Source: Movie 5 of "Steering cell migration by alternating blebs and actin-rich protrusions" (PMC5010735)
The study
The authors transplant single mesendoderm progenitor cells into zebrafish embryos, film them migrating during gastrulation, and study how the protrusions they form relate to their paths. They distinguish blebs (spherical protrusions initially without actin) from actin-rich protrusions (containing actin throughout their expansion).

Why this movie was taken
It shows donor progenitors expressing constitutively active Ezrin (CAEzrin, T564D), used to increase attachment of the membrane to the actin cortex. Donor cells also receive the Nodal ligand Cyclops to induce mesendoderm fate; hosts in these experiments are MZoep mutants, which lack mesendoderm progenitors. Green is Lifeact-GFP (actin). The caption calls red a plasma membrane marker (GPI-RFP), but the paper's text and figures describe red Dextran-Alexa 594 filling the cytoplasm; which applies is unsure. White lines, unexplained in the caption, are probably cell-centre tracks, drawn in full from the start. Two-photon, 63x, frames 10–25 s apart, between 6 and 8 hpf. Single panel; clock in min:s, 00:00 to 49:49. Scale bar 10 µm.

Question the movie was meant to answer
What protrusions do cells expressing CAEzrin form, where on the cell, and how do the cells move?

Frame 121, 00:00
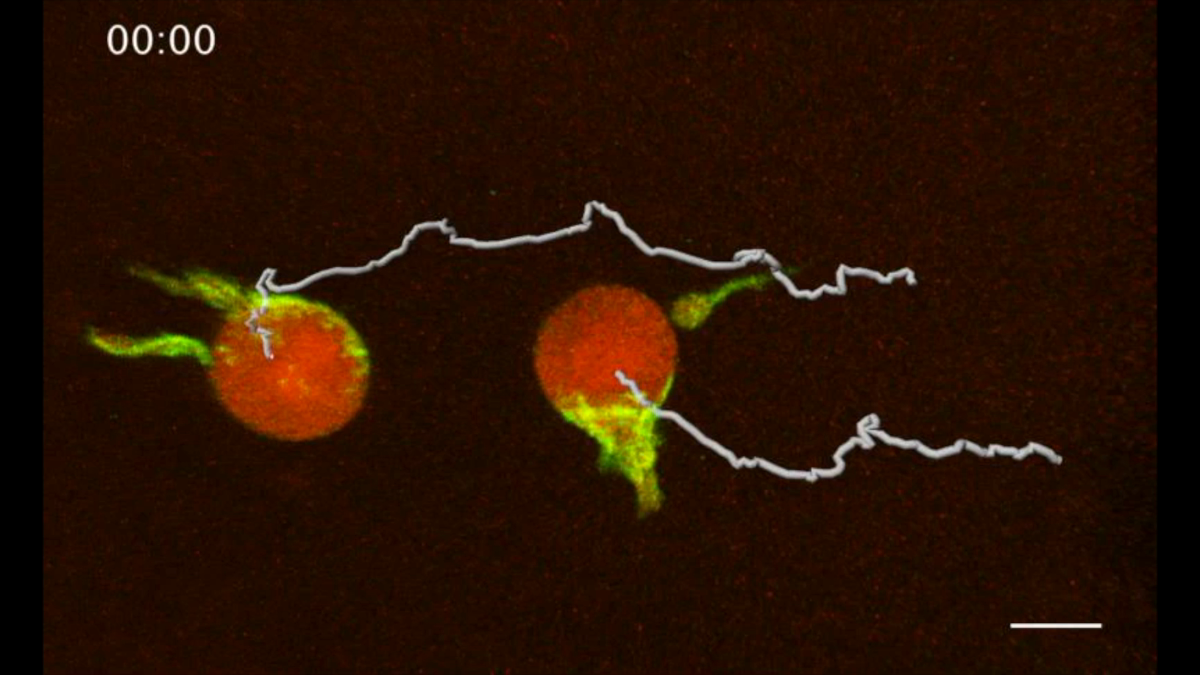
Two transplanted mesendoderm progenitors sit apart in a host whose own unlabelled cells surround them, so each must find its path largely as an individual. Such progenitors normally move by combining blebs, where pressure pushes membrane off the cortex and actin refills it later, with actin-rich protrusions driven by polymerisation from the start. Ezrin links membrane to cortical actin. The phosphomimetic T564D form should hold that link closed, so the experiment asks whether blebbing falls, which protrusions remain, and whether the cells still migrate in a directed way.

At the start both cells are already polarised in their actin. Lifeact is concentrated in protrusions and the adjoining cortex, while the rest of each round body, about 16 µm across, has little. One cell extends two slender processes away from its neighbour; the neighbour has a broad, tapering protrusion roughly at right angles to them. No actin-free spherical bulge is evident, although one frame cannot show how these protrusions expanded. A small Lifeact-rich piece with a thin tail lies beyond the neighbour, perhaps joined to it out of plane or belonging to another cell. The second signal fills the cell bodies, which fits cytoplasmic dextran better than a membrane marker. The tracks suggest long, fairly directed paths, away from the first cell's current protrusions.

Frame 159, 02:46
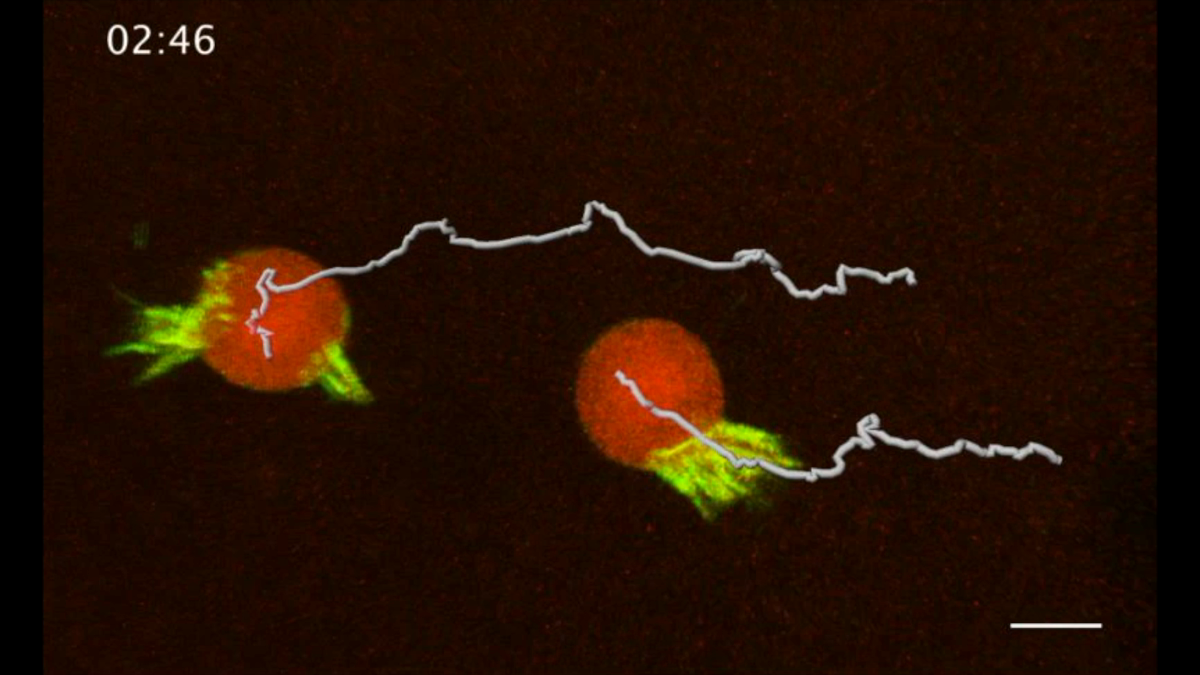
The neighbour cell re-aims its front and then follows it. It grows a new Lifeact-rich lobe beside its old protrusion by 00:50 and withdraws the old tip by 01:23. It then clears actin from the rest of that side, leaving one spiky fan aligned with its track. Its body advances about 6 µm toward the fan, roughly 2 µm/min, consistent with traction from polymerising, adhering protrusions.

The small outlying piece probably belonged to this cell: its bulb merges with the body by 00:50, leaving a thread that fades, as a retracting process would.

The first cell is less settled. Its two slender processes shorten into a fan of spikes, while a cortical actin patch on the opposite flank grows into a second protrusion by 02:46. With competing fronts, it shifts only about 5 µm, mostly sideways.

Lifeact is present in the new protrusions when they first appear, and no empty spherical bulge is seen, as expected if CAEzrin suppresses blebbing. Very brief blebs could be missed.

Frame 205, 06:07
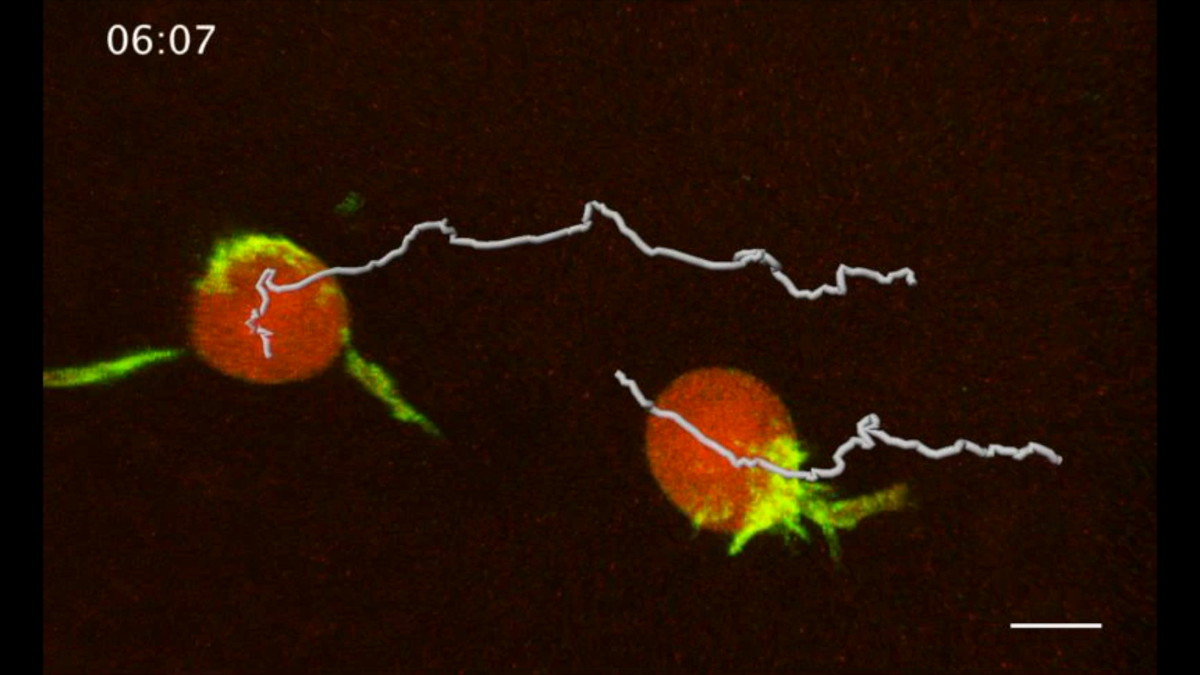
The neighbour cell now migrates productively by concentrating its actin assembly in one protrusion. Its fan narrows into a single Lifeact-rich process by 03:37, which lengthens as the body advances. The cell covers about 10 µm overall (roughly 3 µm/min), fastest between 03:37 and 04:27. The tip then holds its place until 05:00 while the body creeps closer, as expected if the process is anchored and pulling, although adhesion is not visible here. By 05:33 the cell has swung its front toward the next stretch of its track, and by 06:07 it has split it into several spikes and a thin branch, probably sampling new directions.

The first cell stretches its two opposed processes into long, slender extensions but moves only about 1 µm, so their pulls probably cancel. From about 05:00 it builds a third actin domain, a cortical cap between them, perhaps its next front.

No actin-free spherical bulge appears. The cap could be a refilled bleb, but no empty stage is seen.

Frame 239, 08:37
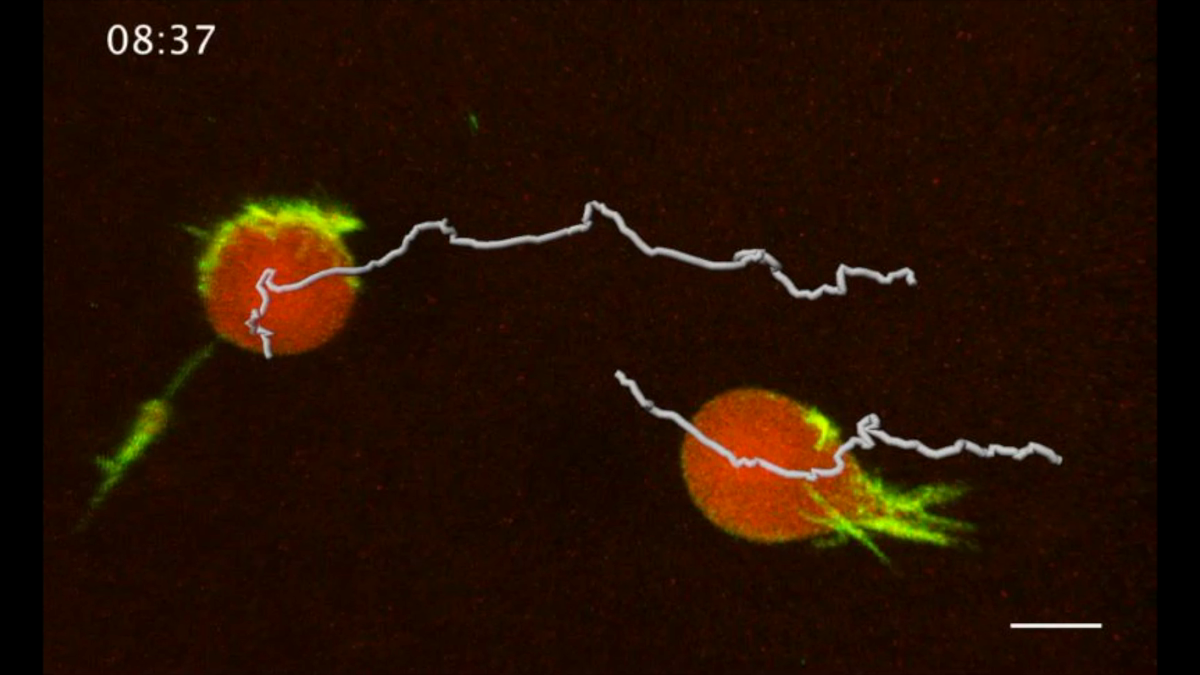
The first cell resolves its competition between fronts in favour of the cortical cap. By 06:40 the cap has grown into a spiky Lifeact-rich lobe, and from 07:47 it spreads around the cortex toward the side its track will take. Meanwhile the process on the neighbour's side shrinks to a stub and is gone by 08:37. The other long process persists but swings to the rear, joined to the body by a thin thread, probably now a trailing remnant rather than a pulling front. With opposition reduced, the body shifts about 3 µm toward the cap.

The neighbour cell keeps one dominant front: its spikes gather into a compact fan by 06:57, then re-extend, and the body follows by 4–5 µm (just under 2 µm/min). A separate cortical actin patch, small at 08:04 and bright by 08:37, lies where its track soon turns, so it may start the next front.

The first cell's cap stays filled with Lifeact as it expands, which weakens the refilled-bleb alternative. No actin-free bulge is seen on either cell.

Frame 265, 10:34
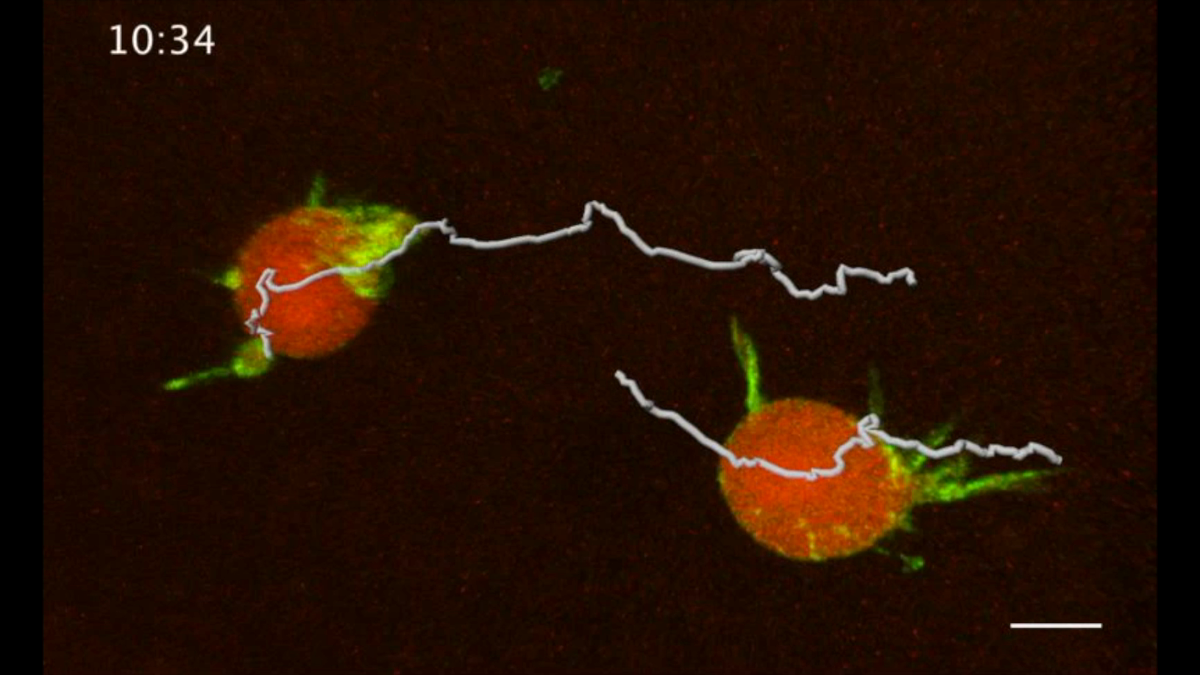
The first cell finishes repolarising, gathering its front toward the track and reeling in its rear. Its actin cap sends out spikes by 09:27, then condenses into one Lifeact-rich lobe on the track-facing side. The trailing process now proves to be a retracting tail: its bulb, which contains some of the cell-body signal, travels roughly 12 µm to the body, with a late spurt after 10:17. The body moves about 3 µm, speeding up from about 1 to 2 µm/min as the lobe condenses and the tail shortens, so stronger traction and a releasing tail could both contribute.

The neighbour cell advances about 4 µm by 10:01, most of it in a quick step before 09:11, then nearly stalls while its main process narrows along the track. The cortical patch I suggested as its next front has not become one. It apparently becomes a spiky fan and then a single long process, slipping toward the rear flank as the body passes, perhaps through cortical flow or anchorage outside the cell. Flank spikes on the opposite side shrink to remnants.

Protrusions thus also form off-axis, but no actin-free bleb is seen.

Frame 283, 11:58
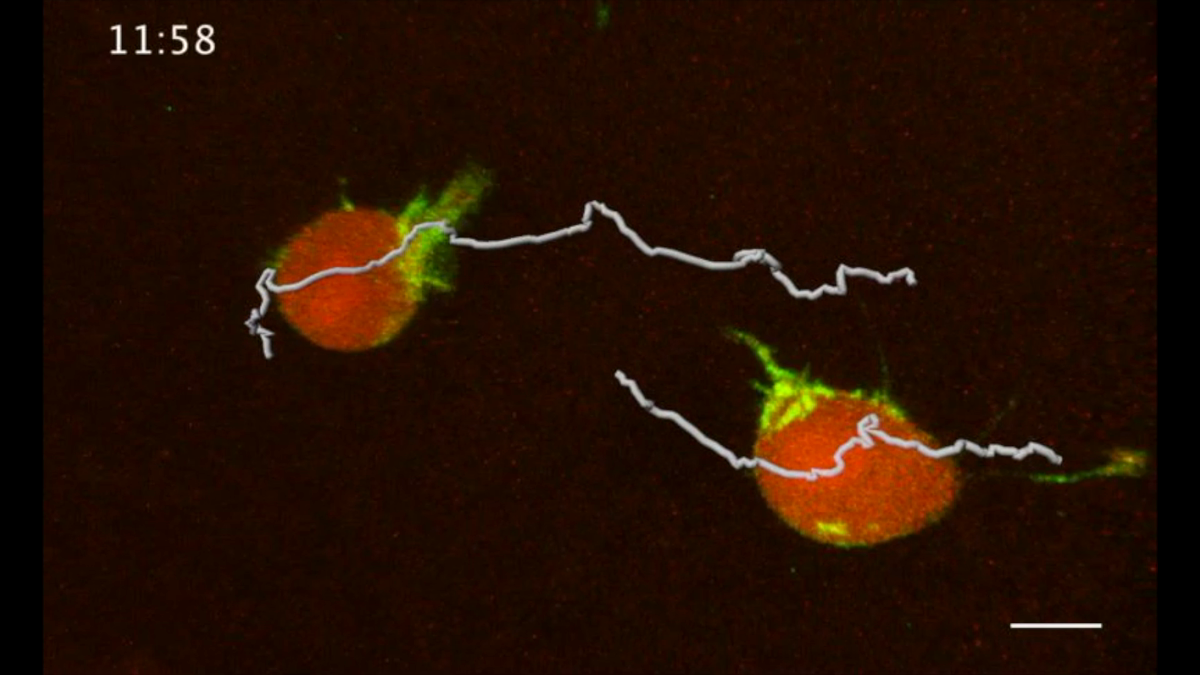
The first cell now migrates as a singly polarised cell. Its tail is drawn into the body by about 11:24, while the Lifeact-rich lobe opens into a fan with one longer process ahead. The body advances about 5 µm (roughly 3.5 µm/min), fastest between 10:51 and 11:41 as the last of the tail goes in, which fits the idea that the tail was a drag.

The neighbour cell changes its actin polarity. Its leading process thins by 11:08 and the body tapers into it while moving about 4 µm, as if pulled. Lifeact then fades from the base outward, leaving a distal remnant, and the advance slows. From 11:24 actin builds at the foot of the rear-flank process, forming a broad spiky domain by 11:58. The two domains may compete for actin or its regulators. I dismissed this flank too early as a possible next front.

The neighbour's leading edge becomes actin-poor, but its tapering, gradual shape suggests traction rather than a bleb.

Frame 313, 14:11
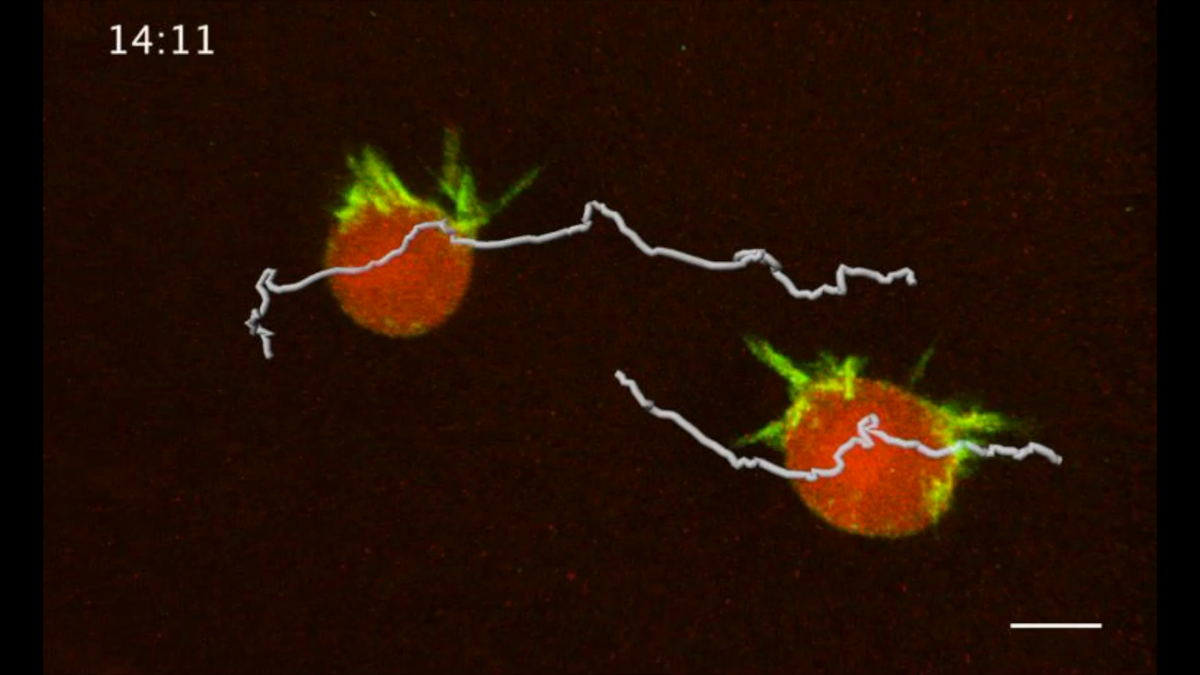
The neighbour cell loses its leading anchor and slows between two rival fronts. The distal remnant of its old process draws back roughly 10 µm and rejoins the body as a thin streak by 12:48, and the tapered body rounds up as if tension had been released. It shifts only about 3 µm (1.3 µm/min). Actin on the flank meanwhile spreads along the adjoining cortex, but by 13:21 a new spiky fan with a bright cortical base forms where the process came in. By 14:11 both ends bear spikes, so the flank has not simply replaced the original front. Retracted material may have been recycled into the fan, though fresh assembly there is equally possible.

The first cell keeps migrating steadily, about 6 µm (2.5 µm/min). Its leading process forks and splays into spikes, while a cortical Lifeact patch beside it, evident by 12:31, grows into a second spiky lobe. The two fronts are neighbours rather than opposed, so their pulls probably partly add.

New protrusions emerge from already actin-rich cortex, and no empty bulge is seen.

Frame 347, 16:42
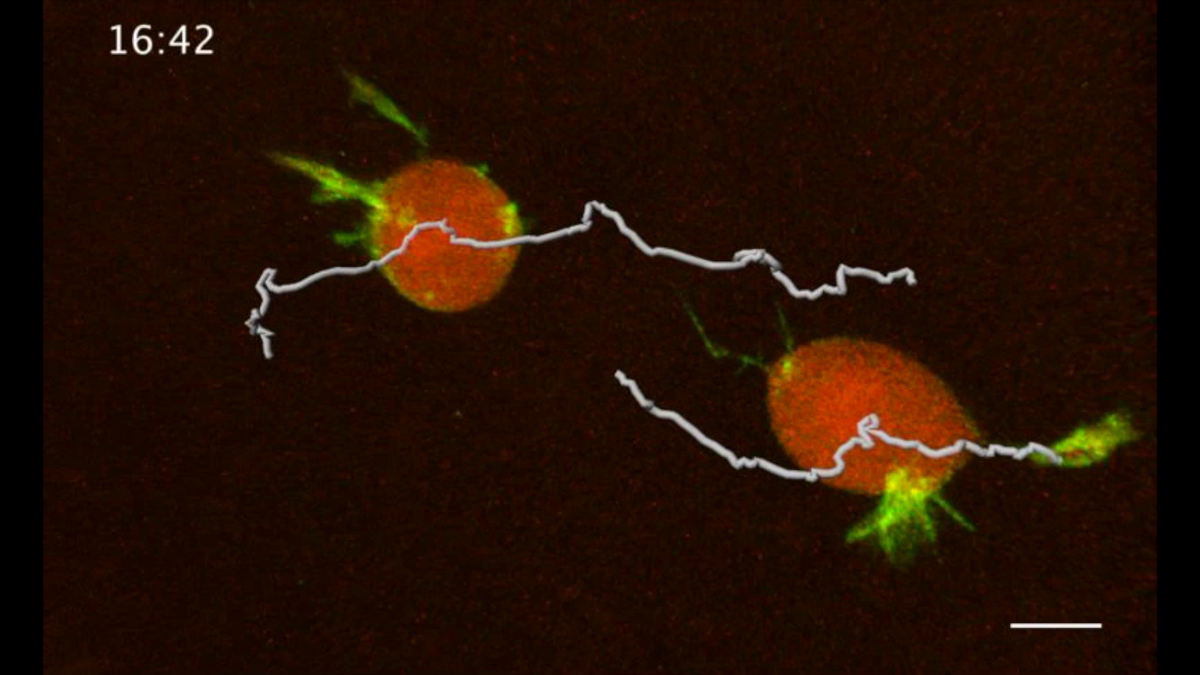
The neighbour cell is stretched between its two rival fronts, then starts a third. Its track-facing fan lengthens while actin persists at the opposite end, and the body is drawn into an ovoid tapering toward both, as if under tension. It shifts about 4 µm sideways by 15:51, then stalls. Lifeact next drains from the base of the track-facing process, isolating its distal part as at 11:58, while the opposite end shrinks to threads. A cortical patch between them, distinct by 15:01, grows into a spiky lobe, on the side away from that shift.

At 15:01 curved actin bands lie inside a slightly bulged edge. They could be old cortex within a quickly refilled bleb or surface folds seen in projection; no empty stage is seen.

The first cell advances about 6 µm even though its leading spikes wither, leaving a small cortical patch. Its other lobe trails and splits into retracting-looking processes, so my suggestion that the two fronts add their pull now looks doubtful. Residual traction or movement of the host tissue may contribute.

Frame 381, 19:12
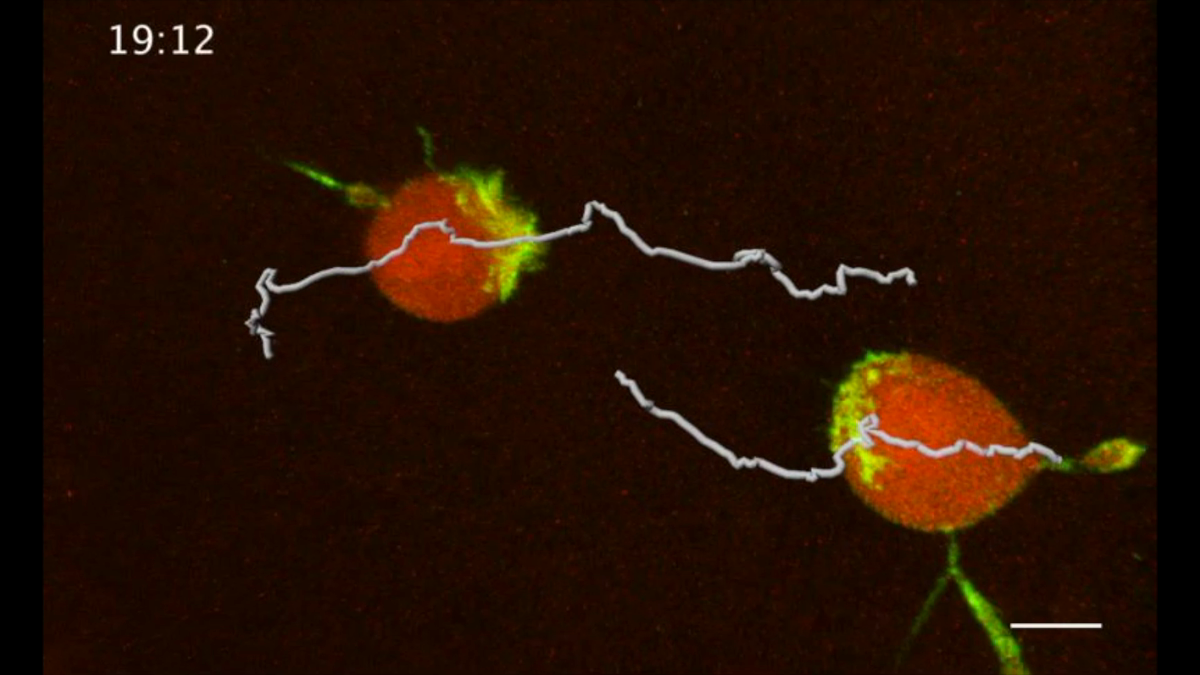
The first cell rebuilds its front but pauses while doing so. The cortical patch I described as left over from withered spikes seeds a Lifeact-rich rim by 17:31 and a broad crescent by 18:05, which thickens and turns spiky by 19:12. Its rear processes meanwhile shrink, one ending in a bulb close to the body. The body creeps about 1.5 µm forward until 17:31, then slips back by as much, so cortical assembly alone does not move the cell; the new front probably still lacks traction.

The neighbour cell advances about 7 µm (nearly 3 µm/min) along its track, tapering toward the isolated remnant of its leading process. That remnant rounds into a bulb on a thin thread, but the gap closes mainly by body movement, so it may still be anchored. The third front loses its actin-rich base and narrows to a forked off-axis process. A broad actin domain brightens at the rear between 18:38 and 19:12, either contractile cortex or another rival front.

No empty bleb is seen; the first cell's crescent grows gradually out of cortex that already holds actin.

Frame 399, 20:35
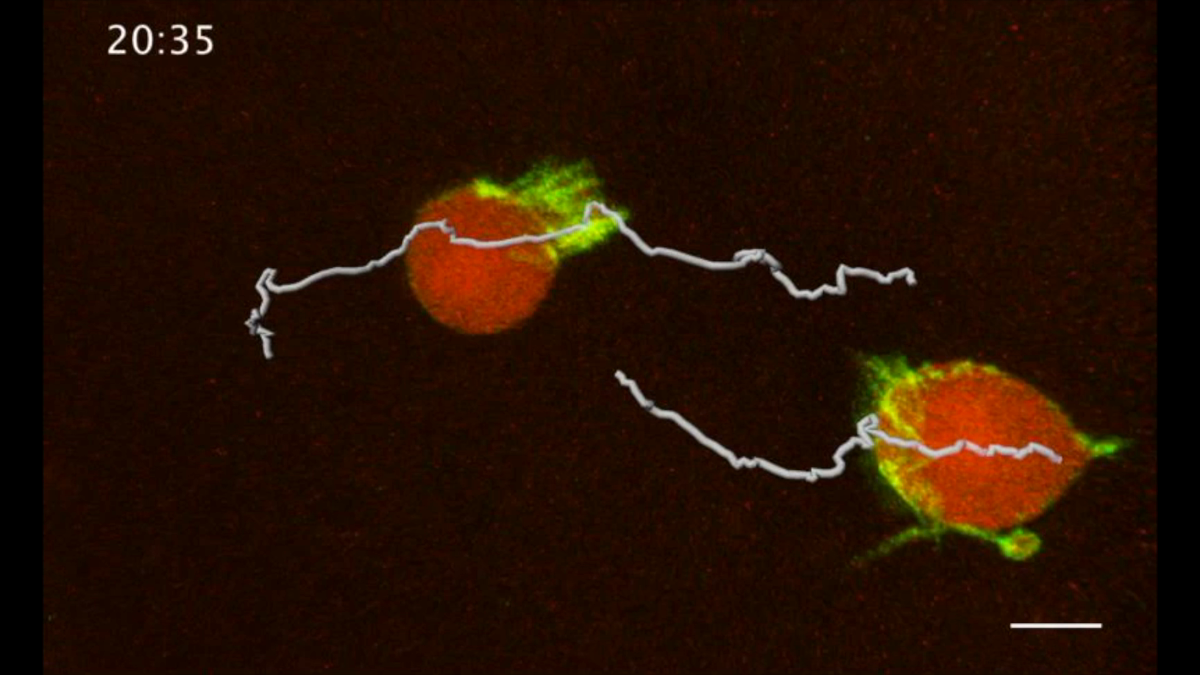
The first cell turns its rebuilt front into directed movement. Its Lifeact crescent opens into a spiky fan, then gathers into one broad lobe reaching toward the track. The old rear processes have disappeared by about 20:02. The body advances about 4 µm, half of it by then and half in the last 33 s, so it speeds up to nearly 4 µm/min, consistent with new traction plus loss of rear drag.

The neighbour cell advances about 5 µm (over 3 µm/min) onto its leading remnant. The remnant splays into spikes and becomes a short stub at the tapered front, while its tip barely moves, strengthening the case for an anchor. The off-axis process recoils abruptly between 19:29 and 19:45, then a Lifeact-rimmed bulb containing cell-body signal draws up against the flank: a retracting process, not a bleb.

The neighbour's rear cortex grows spikes, favouring a protrusive rival front, though contractility may coexist. Curved inner actin bands there resemble old cortex behind a refilled bleb, but the rear edge moves forward and no actin-free stage is seen, so cortical folding is at least as likely.

